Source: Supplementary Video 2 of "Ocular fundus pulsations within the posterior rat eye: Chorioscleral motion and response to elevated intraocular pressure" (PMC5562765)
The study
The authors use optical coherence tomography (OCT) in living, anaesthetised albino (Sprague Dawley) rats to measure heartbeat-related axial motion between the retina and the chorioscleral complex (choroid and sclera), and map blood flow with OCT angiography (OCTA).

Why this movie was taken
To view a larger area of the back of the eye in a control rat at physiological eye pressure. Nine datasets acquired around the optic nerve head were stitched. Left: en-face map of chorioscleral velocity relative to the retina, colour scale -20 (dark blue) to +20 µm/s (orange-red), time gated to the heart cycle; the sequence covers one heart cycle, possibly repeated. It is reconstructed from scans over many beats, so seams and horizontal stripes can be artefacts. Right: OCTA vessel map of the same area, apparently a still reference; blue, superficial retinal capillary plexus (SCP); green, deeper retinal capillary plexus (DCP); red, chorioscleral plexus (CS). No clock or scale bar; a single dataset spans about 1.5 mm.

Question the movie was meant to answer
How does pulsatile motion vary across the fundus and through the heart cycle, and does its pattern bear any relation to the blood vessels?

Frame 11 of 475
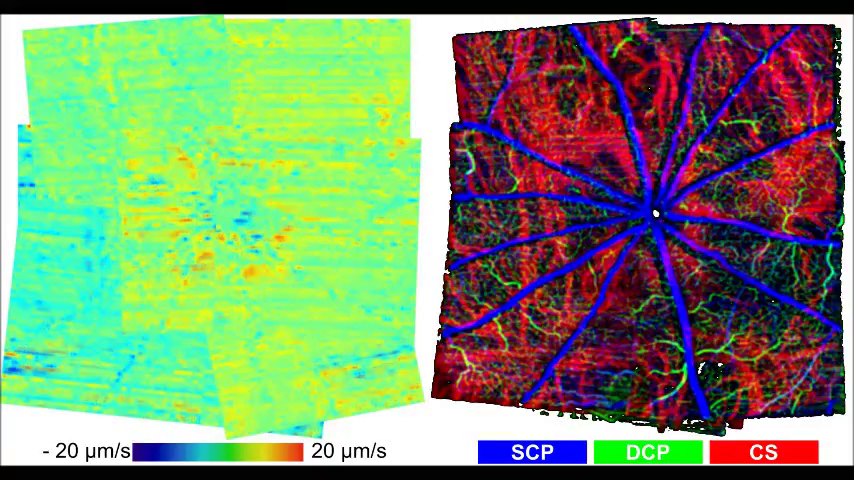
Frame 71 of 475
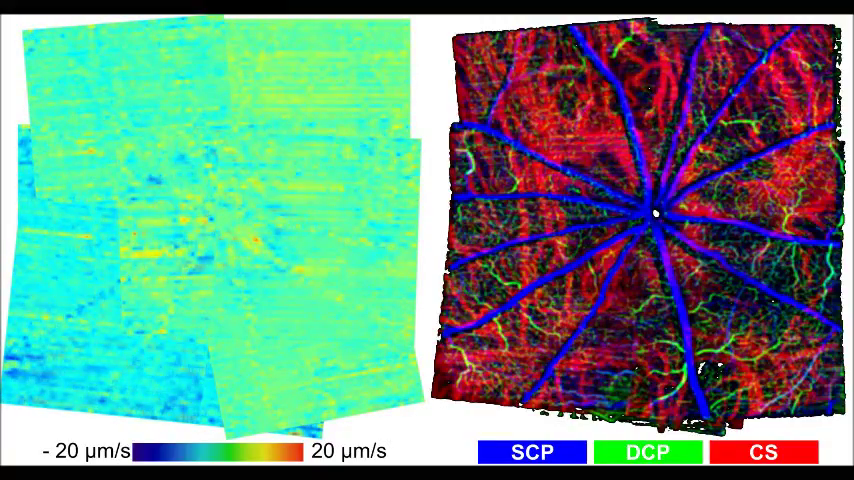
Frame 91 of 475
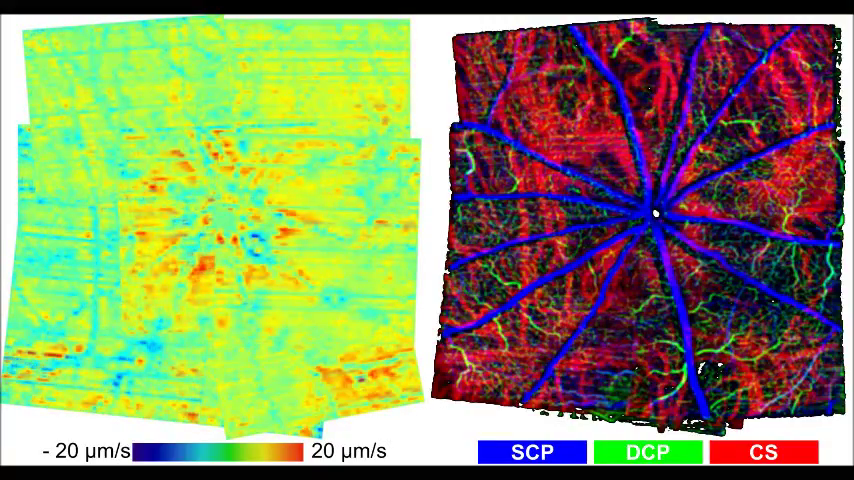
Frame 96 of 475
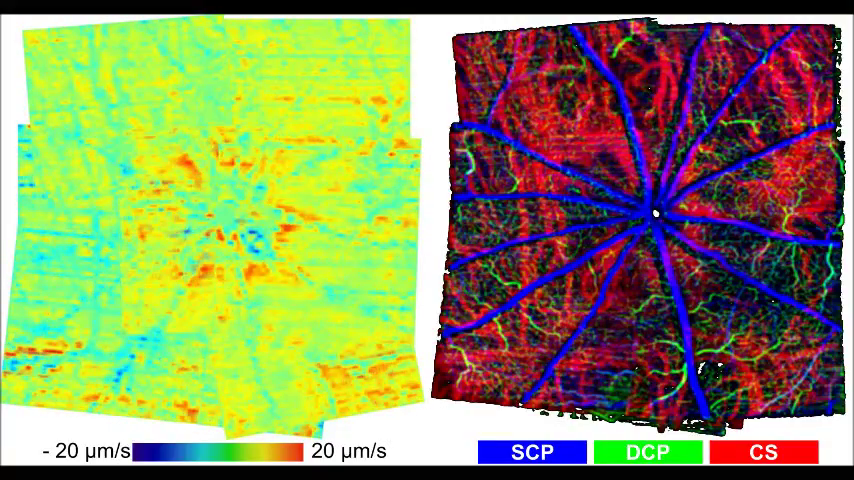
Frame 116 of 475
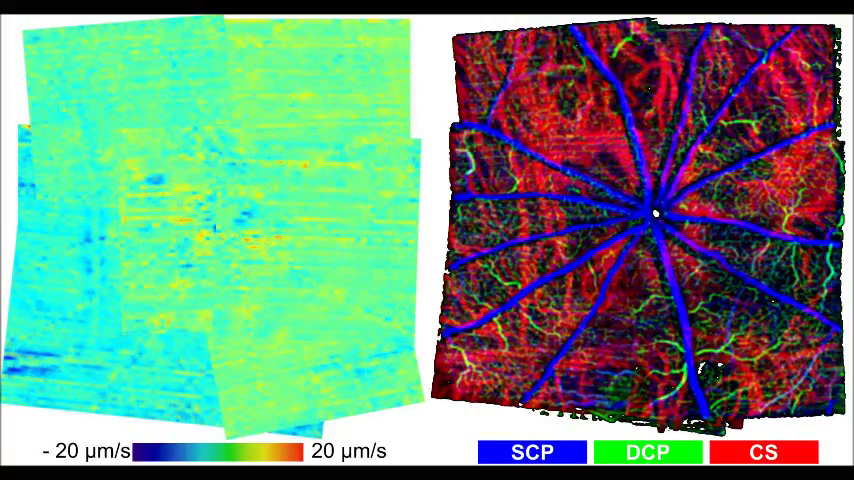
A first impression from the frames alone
Opposed motion may continue outward along one retinal vessel instead of being confined to the patch beside the disc. Seen: the patch is positive through the drift (27-68), peaks mid-drift (about 41-54), and becomes a negative ring with a paler centre on the upstroke and crest (91-96). Small positive beads lie roughly along the same outward course during the drift, and a focal negative spot lies near that course on the upstroke. Inference: the retina carried by a pulsating vessel could be moving against the choroid, or vessel flow could bias the signal below. The ring with a paler centre would also fit wrapped or decorrelated phase in a vessel core. Earlier notes treated the patch and spokes separately, so a shared vessel origin would explain both.

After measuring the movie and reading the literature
Retinal vessels imprint on rat choroid pulsation map
In a heartbeat-motion map of one rat's eye, the apparent motion of the tissue behind the retina is clearly weakened along 9 of 12 large retinal vessels and seems to run backwards in small patches on some of them, which may come from using the retina, vessels included, as the motion reference rather than from true backward motion.

What is missing comes first: the cause cannot be tested, because that needs raw phase data, and everything rests on one mosaic of one rat.

The first reader saw an opposed patch on the lower-right retinal vessel beside the disc and asked whether opposition runs outward along it. The patch is real. While the surroundings drift at -2 to -3 µm/s its core reaches +7, and at crest it is negative while they read +2 to +4. Its fundamental is 176 degrees, against about 0 in references.

The outward extension is only partly right. One bead on the same vessel, 136 pixels out, is also antiphase (177 degrees), but the stretch between is merely attenuated. Nor is the vessel alone: of 17 strictly opposed blobs, 16 lie at retinal vessels (7 expected), and 8 of 9 beyond 60 pixels (1.8 expected). Distal ones sit on 5 of 12 vessels; five vessels have none. Only 2 of 7 sampled foci are clean antiphase, and many blobs are near the 1 µm/s uncertainty of the zero.

The steadier finding is attenuation. Beyond 60 pixels, motion is weaker on the vessel than beside it on 9 of 12 vessels; vessels 1, 3 and 10 do not show it clearly. Because registration had been tuned on this contrast, I fitted one half of the map and tested the other: the attenuation held in 4 of 4 splits, the blob association in 3 of 4.

Why should a choroid map show retinal vessels? The reference phase is taken per A-scan through the whole retina, so blood and wall lie inside it. Trails beneath vessels appear in the paper's own B-scans at 65 mmHg and not at 95 mmHg, where superficial flux has collapsed. Random flow phase or shadow is a likely reason for attenuation. Human work warns that full-depth correction wrongly removes vessel-driven motion, which might explain reversal, but mouse work found retina and choroid moving oppositely, which would enlarge the difference instead. True opposed choroidal motion, a signed trail, or wrapping at crest therefore stay open; wrapping cannot explain the modest, long drift signal.

The paper prints the crest ring without comment, and the group's later paper acknowledges a vessel imprint. What is left is the weakening and the antiphase sign, in one eye: mainly a caution to mask retinal vessels before reading choroidal pulsation.

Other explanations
All for the patch, none testable without raw phase.
1. Signed phase bias from forward-scattering or flow trail (about 20%). For: on the vessel; trails in Fig. 5; such projection artefacts acknowledged in PMC8884196. Against: 41% of the patch lies over 3 px from the vessel mask, and decorrelated flow should average to zero, not to a steady +7.
2. Phase wrapping, limit ±20.33 µm/s (about 10%). For: pixels reach -19 in the patch box at crest, paler ring centre. Against: the long drift is +4 to +7 in the core, far from the limit, yet opposed.
3. True opposed chorioscleral motion, for example over a peripapillary choroidal vessel (about 30%). For: broad, focal; Fig. 5c,d shows local motion of both signs near choroidal vessels at 95 mmHg. Against: distal opposed blobs follow retinal vessels, 8 of 9; choroidal red around sampled foci varies from 10 to 129.
4. Chance or stitching: unlikely for the imprint (held-out gain 4 of 4 splits); not excluded for single small blobs (one split P 0.136).

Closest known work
Nearest: PMC8884196 (opened in part), same group, mouse, photoreceptor reference. Same: pulsatile deformation at large retinal vessels, oppositely directed retina and choroid, acknowledged imprint of retinal vessels on choroidal displacement maps. Differs: imprint described as artificially elevated deformation, not lowered or reversed.
PMC8606136 (opened in part): human retina; vessel-driven tissue motion up to about 1.6 µm, and full-depth per-A-scan correction wrongly compensates some of it. Differs: no choroid map, no reversal.
PMC6414623 (not opened; abstract only): venous pulsation by OCT.
Left as new: weakened motion on 9 of 12 vessels and antiphase foci in a retina-referenced rat map. Searching was limited to openly licensed papers.

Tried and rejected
Colour-bar lookup: poor match, replaced by jet. Disc as zero: rejected, it reads -0.4 to -1.6 in most phases, so small signed values (about 1 µm/s) are weak evidence; several blobs, the distal bead included, are near that size. Reversal continuous along the vessel: rejected. Confined to one vessel: rejected. Common to all vessels: rejected (5 of 12 have no strict blob). Choroidal vessel as common cause: on-vessel gain rises weakly with red (rho 0.18), the wrong direction. Enhanced flanks: not clear beyond 60 px. A first run of the held-out test returned nothing and was rerun smaller. Vessels 2/3 and 9/10 share proximal traces, so per-vessel counts are not fully independent. Artery versus vein: not determinable.

